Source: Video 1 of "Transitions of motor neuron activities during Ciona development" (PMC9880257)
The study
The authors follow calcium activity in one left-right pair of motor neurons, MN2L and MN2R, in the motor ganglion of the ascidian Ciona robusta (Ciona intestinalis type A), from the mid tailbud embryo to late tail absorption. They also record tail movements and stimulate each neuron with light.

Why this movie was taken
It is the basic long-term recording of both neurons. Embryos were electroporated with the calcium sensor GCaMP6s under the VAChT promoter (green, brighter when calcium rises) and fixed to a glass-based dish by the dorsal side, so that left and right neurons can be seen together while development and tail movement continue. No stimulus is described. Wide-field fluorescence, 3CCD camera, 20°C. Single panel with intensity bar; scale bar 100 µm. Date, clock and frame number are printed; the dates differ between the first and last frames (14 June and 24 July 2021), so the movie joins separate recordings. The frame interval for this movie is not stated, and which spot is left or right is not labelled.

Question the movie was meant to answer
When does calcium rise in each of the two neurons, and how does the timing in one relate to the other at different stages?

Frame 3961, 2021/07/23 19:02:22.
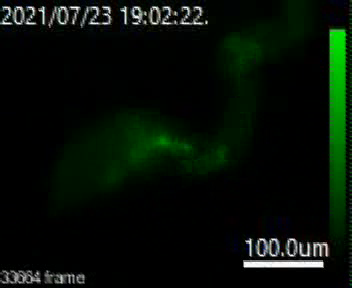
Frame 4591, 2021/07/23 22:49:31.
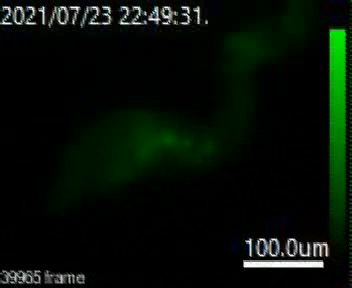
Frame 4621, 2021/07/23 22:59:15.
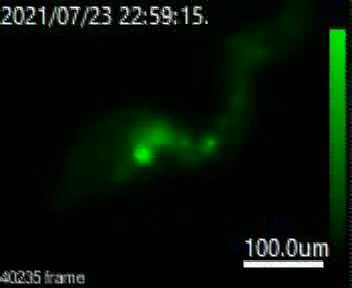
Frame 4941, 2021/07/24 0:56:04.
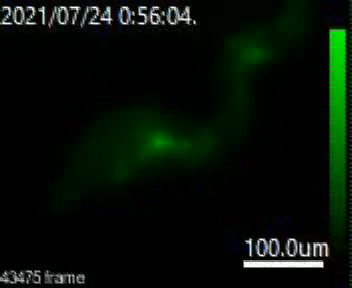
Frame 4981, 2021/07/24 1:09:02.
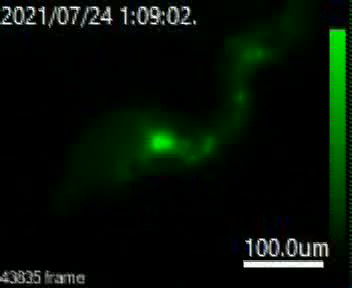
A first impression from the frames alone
A distal tail point stays bright for more than an hour after the 22:59 event while the ganglion is quiet. Seen: the farther fold is diffuse at 22:36–22:49 and not strongly bright at 22:59. A compact point is clear there at 23:28, 0:17 and 0:56, in nearly the same place, although the ganglion is dim at 23:28 and 0:17. At 1:09 a second point is lit nearer the trunk. Inference: a distal varicosity or terminal may hold calcium independently of its soma. Alternatively, distal tail cells may be losing calcium control before tail absorption. In ascidians generally, cell death in the regressing tail spreads from the tip toward the trunk. A twist bringing the fold into focus, autofluorescence or trapped sensor are simpler possibilities.

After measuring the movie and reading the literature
A tail spot outlasts a motor neuron burst
In one Ciona larva at the tail-absorption stage, after one of three motor neuron bursts in that recording that could be followed afterwards, a small patch in a tail fold stayed bright for about two hours, including an hour when the neurons' own region was dim; a slight twist of the tail, which did move a little, could also explain it.

What cannot be tested comes first. There is no reference colour, axon marker, death marker or focus record, so the cause is open. The one test of a tail twist that could be run, comparing earlier quiet frames with the same fold position, found 0 such frames.

What is seen: in the last recording, the motor ganglion bursts at 22:59. A spot in the farther tail fold, about 200 µm along the tail, rises with it and doubles by 23:07. The ganglion is near baseline by 23:18 and quiet for about an hour; the spot stays up until the file ends at 1:09. Its contrast was 5.2 ± 1.3 in earlier quiet frames and never below 20 in the later quiet period. It was redrawn 9 times in that period, so it is not a stale compressed image. The first reader's observation is correct, with three changes: the spot was already rising at 22:59, it is not the tail tip, and the 'second point' at 1:09 is an ordinary burst-following spot that had lit at 22:59 as well.

How often: 1 of 3 testable bursts in this session. Among 13 usable bursts the day before, none left a clear steady spot, but two scores came near that of the real event (13.5 and 15.7 against 17.4). On inspection these were smaller bursts and image blocks. The test would have found only 29 of 52 added copies, so rarity is not established.

Two readings are nearly equal. One is that a piece of labelled tail neurite kept raised calcium after an unusually long burst; the paper marks an axon terminal in a distal fold at this phase. The other is that the fold rolled slightly and brought a bright spot into view. Its edges moved by 1-2 px, beginning at about 22:52, before the burst, and the spot was slightly up at 22:56. Against the twist, whole-fold registration was within 0.3 px and the remaining texture did not change. Another labelled cell or trapped sensor is less likely. Loss of calcium control before tail absorption is untested; Ciona tail cells die from tip to trunk, and nothing here advances trunkward.

The paper's text, and Figures 2, 3, 4 and 7, report the two neurons and their bursts, not a lasting tail signal. Sustained axonal calcium is known in injured or deprived mouse axons. What remains new is one spot in one larva. The raw recording with a red reference would decide.

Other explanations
1. SMALL TWIST, ROLL OR LOCAL FOCUS CHANGE showing a steadily bright varicosity (about 0.35, almost equal to the leading reading). For: edges moved 1-1.5 px by threshold and 1.0-2.2 px by gradient; no earlier frame shares the new position; shift began by 22:52. Against: masked registration of the fold (intensity clipped) gave only 0.1-0.3 px; texture in the rest of the fold unchanged, 0.734 vs 0.750; stepwise rise over about 8 min with the burst, then slow sag. Some of the apparent edge shift may come from the brightening itself. The farther tail patch that dims from 17.7 to 15.9 is not good evidence, as it had wandered between 21.9 and 15.9 before the event.
2. ANOTHER LABELLED CELL (about 0.16): cholinergic caudal neurons and calcium-active nerve-cord cells exist (PMC7596717), and the bar is about 25-30 µm long. Against: no cell outline visible; site lit with earlier bursts.
3. TRAPPED SENSOR, BLEB OR DEBRIS (about 0.12). For: lasts hours. Against: sudden onset, partial decline, further rise from 62.9 to 75.4 around the 0:59 burst.
4. COMPRESSION GHOST (about 0.01). Against: 9 redraws of the spot while the ganglion was quiet.
APOPTOSIS WAVE as a cause of 1-3: not tested. Ciona tail apoptosis runs tip to trunk; nothing here advances trunkward, since the later mid-tail spot had already lit at 22:59.

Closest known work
NEAREST: PMC9880257 (source, opened): same movie; motor bursts to late tail absorption and bright axon terminals in the distal fold. Left as new: one spot that stays bright after a burst while the ganglion is dim.
PMC7596717 (opened at passages): calcium transients in Ciona motor ganglion and nerve-cord cells, and cholinergic caudal neurons; swimming larvae, transients, not an hours-long spot.
PMC10923776 (opened at passages): caspase 8/10 and tip-to-trunk apoptosis in Ciona tail regression; the passages found show no calcium imaging.
PMC12176390 (opened at passages): calcium rise in adhesive papillae; other tissue and earlier.
PMC7578030 (opened at passages): staging of tail absorption; no calcium.
PMC6399429 (opened at passages): axonal GCaMP6f rises by 40 min before spheroids in NGF-deprived mouse sensory axons; culture, mammal, no burst.
PMC7508847 (opened at passages): calcium-rich spheroids in injured mouse sympathetic axons (Fluo-4); soma removed. Sustained axonal calcium is thus known in general; degeneration was not tested here.

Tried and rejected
Compression ghost: rejected (9 redraws); my earlier count of 17 refreshes was wrong, a check lists 16 large frame changes from 4618 to 4933, some due to the burst itself.
General refocus: not supported. Local twist: NOT rejected.
Trunkward spread: rejected for the 1:09 spot, which lit at 22:59 too.
General after-effect of bursts: my first claim that the fold 'returned each time' in 14 bursts was too strong. In a check contrast after the burst at 2143 reached 36.5 and after 2512 reached 28.4. A before/after difference test with 13 usable bursts gave scores 3.9-15.7 (median 5.8) against 17.4 for 22:59; two came close (2143: 13.5; 2755: 15.7), and sensitivity was only 29 of 52 added copies. Inspection of those two shows smaller later bursts and codec blocks, fading within the sampled frames, with no steady compact spot. The earlier 3907 and 3952 bursts scored 2.9 and 4.4.
Coupling to the 0:37 ganglion rise: the spot's mean rises but its contrast does not (20-24), so haze is likely.
Whether the spot leads the burst: not resolvable at 3-min sampling.

